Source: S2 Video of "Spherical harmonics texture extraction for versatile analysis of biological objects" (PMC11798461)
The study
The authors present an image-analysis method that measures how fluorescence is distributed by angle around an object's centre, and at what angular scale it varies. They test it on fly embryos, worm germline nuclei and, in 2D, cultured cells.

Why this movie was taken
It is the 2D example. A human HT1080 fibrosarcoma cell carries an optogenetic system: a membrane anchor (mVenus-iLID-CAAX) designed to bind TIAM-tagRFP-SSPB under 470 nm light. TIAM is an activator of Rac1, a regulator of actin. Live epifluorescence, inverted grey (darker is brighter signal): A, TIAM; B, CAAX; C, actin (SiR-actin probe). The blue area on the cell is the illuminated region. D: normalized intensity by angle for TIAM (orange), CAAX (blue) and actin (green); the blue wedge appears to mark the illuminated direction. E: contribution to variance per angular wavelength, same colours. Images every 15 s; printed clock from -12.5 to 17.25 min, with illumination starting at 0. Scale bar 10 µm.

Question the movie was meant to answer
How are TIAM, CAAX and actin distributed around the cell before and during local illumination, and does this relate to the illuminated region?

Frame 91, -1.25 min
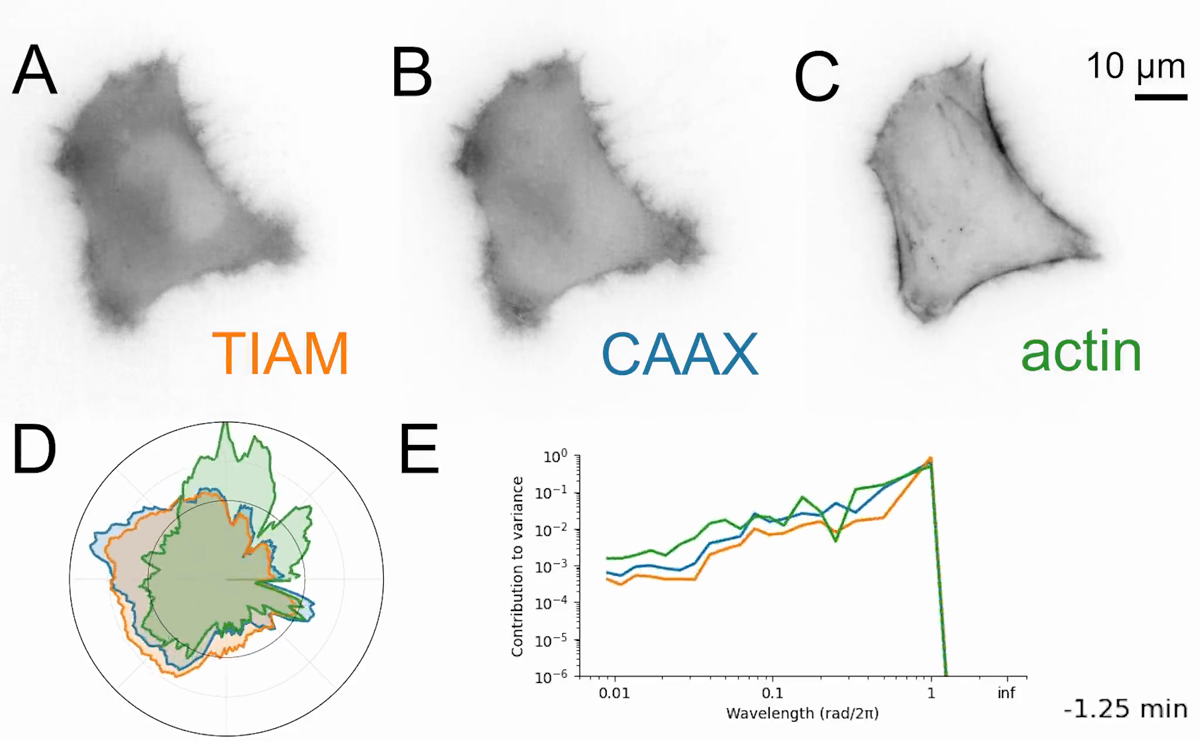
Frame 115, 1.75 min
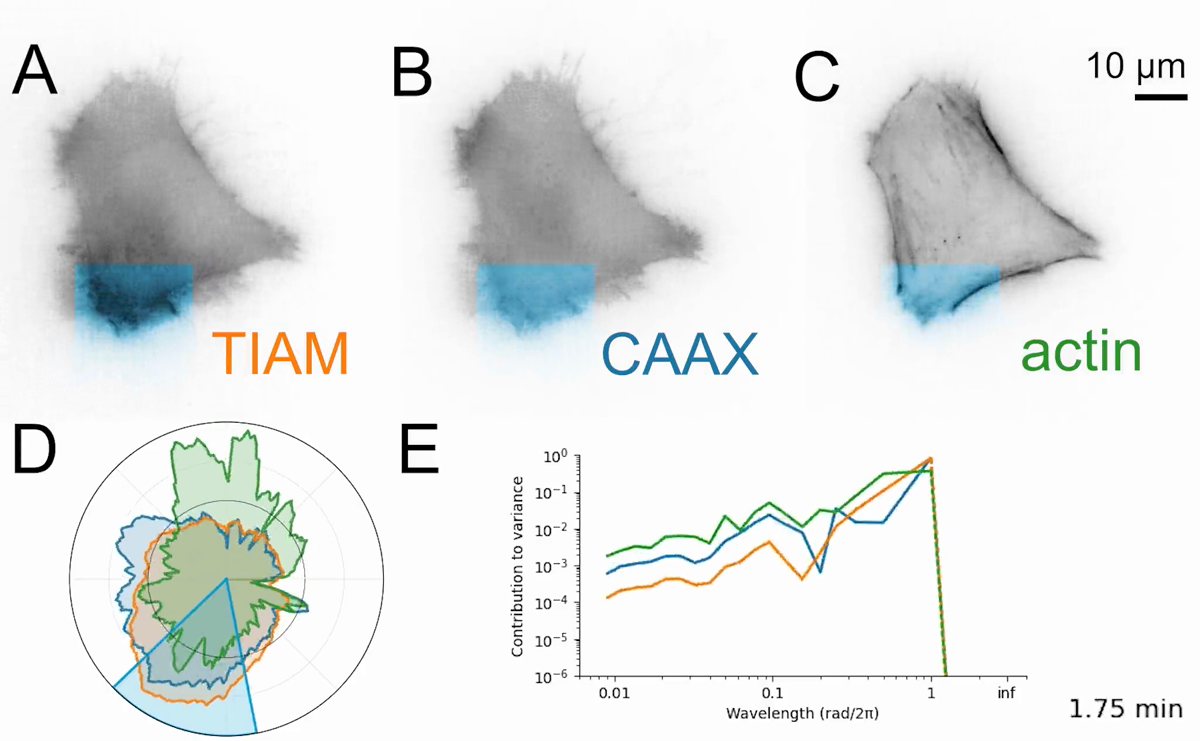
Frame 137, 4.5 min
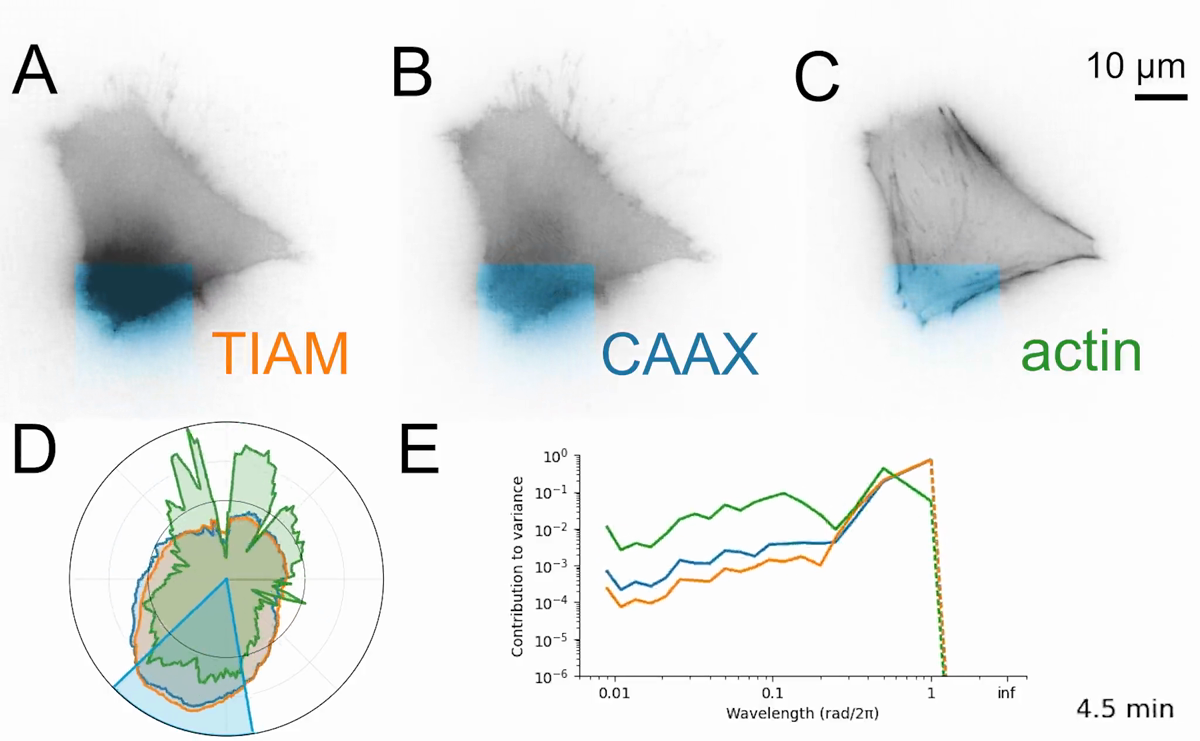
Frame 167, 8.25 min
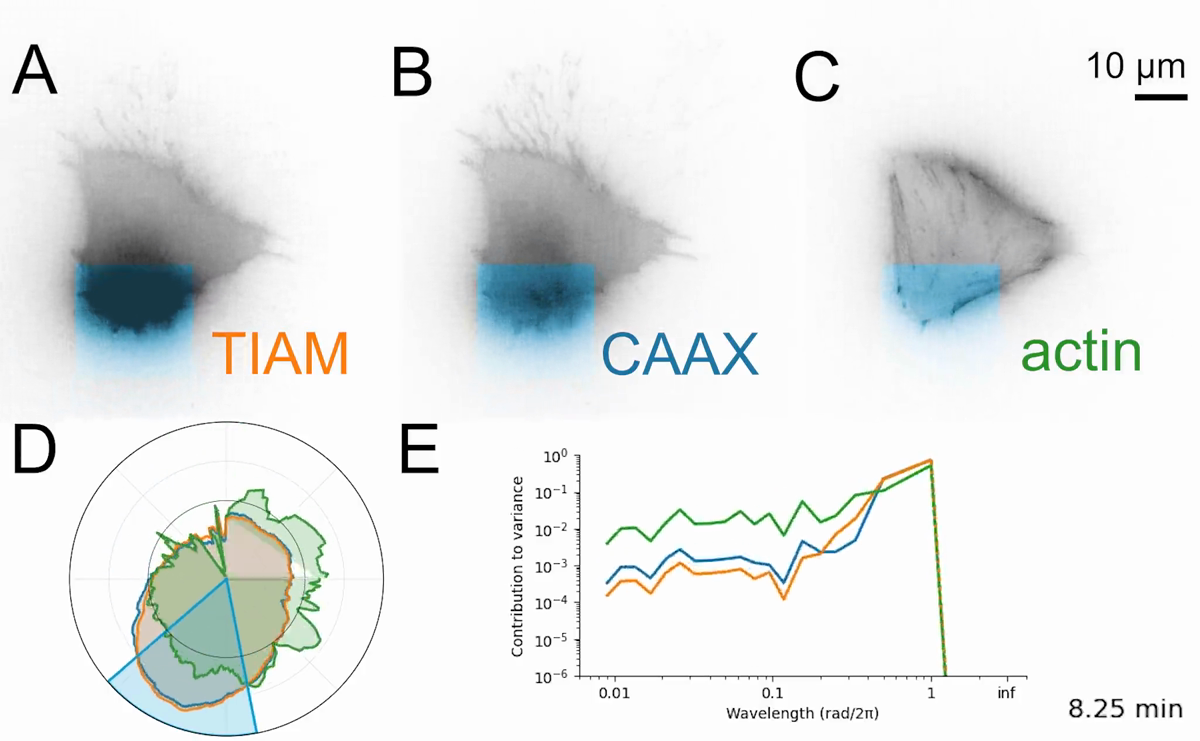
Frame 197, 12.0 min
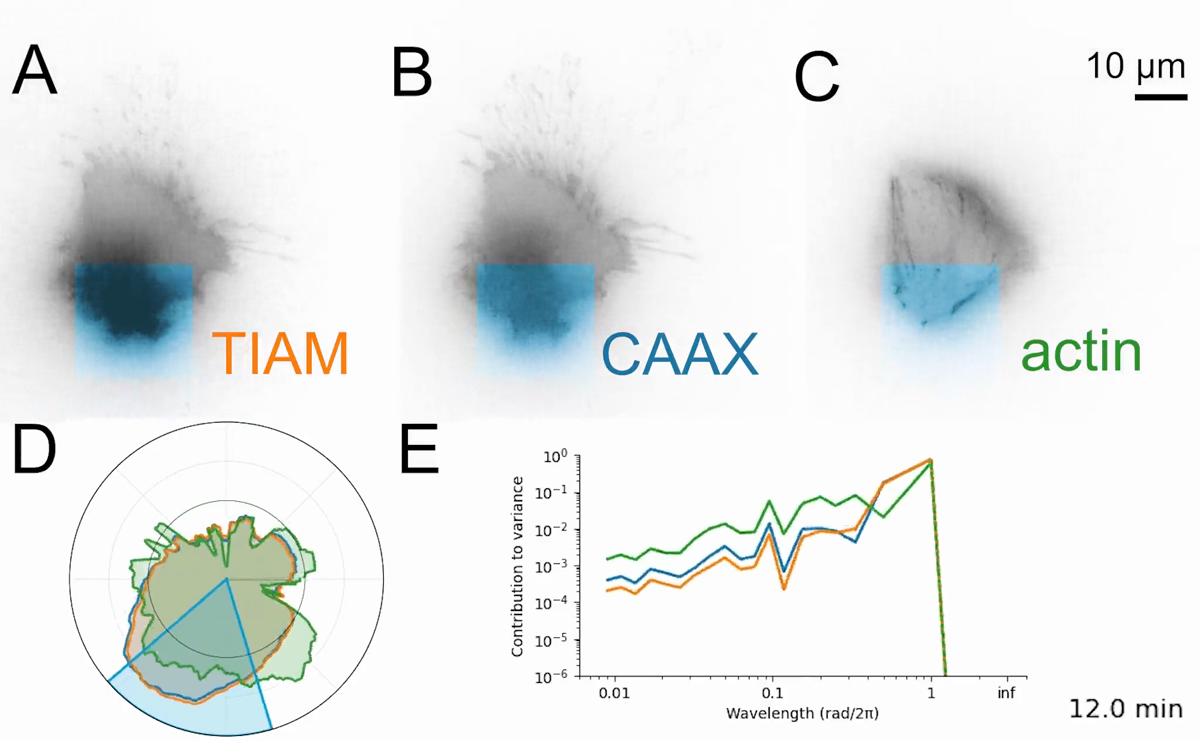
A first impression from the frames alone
The strongest shape change under local TIAM recruitment is remote: the far end starts retracting within about a minute, while the lit edge hardly advances. Seen: the far end begins to pull in at about 0.25-1.75 min and withdraws by roughly 17 µm by 8 min, trailing fibres. Over the same period the TIAM-dense margin holds its place with no clear net advance. Established: TIAM activates Rac1, so protrusion at the lit edge is the expected main output; work cited in the notes reports RhoA and myosin activation opposite local Rac/TIAM1 activation (PMC13279283). Inference: this cell may polarise rear-first, with a fast long-range signal (membrane tension, or competition for a shared cytosolic factor) releasing the rear before a front forms. Alternatively, the retraction is spontaneous, because a corner also retracted before light, at about -11 to -10 min.

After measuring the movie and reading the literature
Far end retracts as lit margin ruffles outward
In one cancer cell lit at one corner to recruit a Rac activator, the far end began pulling in at about the time the light took effect, but membrane along the lit margin spread outward at nearly the same moment, so the cell did not clearly polarise rear-first.

This is one cell and one light onset. Unlit, no-TIAM and moved-light tests are absent, so what caused the retraction is untested.

A human fibrosarcoma cell was lit at one corner to recruit TIAM, an activator of Rac1. The first reader saw the far end retract while the lit edge stayed still, and proposed that the rear leads. The retraction is real; the still lit edge is true only of its tip and of visible actin.

The edge opposite the light withdrew about 3.5 µm by 1.5 min, 10 µm by 4 min and 17 µm by 8 min, in actin and CAAX alike. It had been creeping in; its CAAX area loss steepened from about 10 to 35 µm2/min near time 0, a larger change than at any of 33 overlapping pre-light sham times. Background fibres did not shift, so this is not drift. TIAM jumped at the lit corner at printed -0.25 min, so light took effect slightly before the printed zero.

The lit side moved too. CAAX area inside the box grew from 203 to 240 µm2 by 1.5 min, again beyond all 33 shams, with further gain on both sides of the box, while the far band shrank from 202 to 144. Ruffles are visible beside the overlay. Against this, the lit tip moved only -2 to +1 µm, actin area in the box stayed flat, and at 0.5 min the far end had lost 25 µm2 when the box had gained 3 and the margin to its right 10. Onsets overlap within 15-30 s, so order is not resolved. After about 2 min retraction dominates.

The best account (inference) is ordinary front-rear polarisation: a new ruffling margin and release of an old, fading front begin together. Coincidence remains possible, because the upper-right corner had retracted at about 2 µm/min before light, against 2.6 to 3.3 after, and actin there may have started slightly before recruitment.

The source paper says actin concentrates at the rear 'as it retracts' and infers ruffling at the lit site. Fig 6D shows the shortened cell and 6H the actin angles of three cells; edge timing is not measured. Opposite-side Rho and myosin activation after local Opto-TIAM1 is reported in neutrophil-like cells (PMC13279283). What remains new is the edge timing in one adherent cell. The rear-first claim is not supported, though a lead of under half a minute is not excluded.

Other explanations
1. Spontaneous retraction coinciding with light (0.2). For: upper-right corner retracted at about 2 µm/min before light, the far end was creeping in and its ruffle fading, and actin there may have begun up to 0.5 min before recruitment. Against: 0 of 33 sham times show so large a change, and the lit side changes at the same time.
2. Rear-first polarisation (0.15). For: by 0.5 min the far band had lost 25 µm2 while in-box CAAX had gained 3; actin lit margin shows no break. Against: the right lower margin gained 10 µm2 by then; breakpoint intervals overlap in CAAX; the overlay lightens grey values in the box and can delay threshold detection there.
3. Lit-side gain is glow, not membrane (0.1 before 2 min). For: haze grows later. Against: discrete ruffles outside the box, before CAAX brightens in the box.
4. Light damage or general contraction (0.1). For: late shrinkage and blur. Against: the left side holds while the far end withdraws.
5. Stage drift: excluded.
6. Tension, competition for a shared factor, and Rho/myosin cannot be separated here.

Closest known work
Nearest: PMC13279283 (passages opened). Local opto-PI3K or Opto-TIAM1 raises Rho, with myosin light chain in parallel, at the opposite side of HL-60 cells; for opto-PI3K this needs actin assembly/Arp2/3, and membrane tension and mTORC2 are implicated. Same: local light-driven Rac and a rapid opposite-side response. Differs: neutrophil-like cells with activity reporters. Left as new: edge timing in one adherent fibrosarcoma cell.
PMC5863766 (passages opened): Dictyostelium starts front-first toward attractant and rear-first from repellent. Same question, different cue and organism.
PMC4029798 (passages opened): local PA-Rac1 in PC-3 cells; extending and retracting lamellipodia when light is moved; no remote onset timing in those passages.
PMC6240110 (passages opened): TIAM gradients in HeLa; remote retraction not found in those passages.
PMC12113259 (passages opened): opto-RhoGEF, protrusion then retraction opposite; different GEF.
PMC10297213 (passages opened): ruffling model with a cell-size constraint linking protrusion and retraction.
PMC10724141 (abstract only): Rac stimulates Rho.

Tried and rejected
Steepest-gradient edges along single lines jumped between features, so area bands, several thresholds and radial edges were used. Flank-line breakpoints were unconstrained or early, so light-linked retraction of the long flank is not shown. Lit-side threshold edges after about 2.5 min were not used as proof of protrusion because of haze. The CAAX lower-band break was unconstrained at threshold 75, and actin lower-band breaks disagreed between thresholds (-3.5 to 0.75 min). Drift measured on the trailing-fibre region near the cell was unreliable before about 6 min (its 8 px control failed in two of three intervals); the upper-right background passed its control in all five. 'The far end moved before light' was weakened by finding recruitment one image before printed zero, though actin at the upper-right corner may still lead slightly.

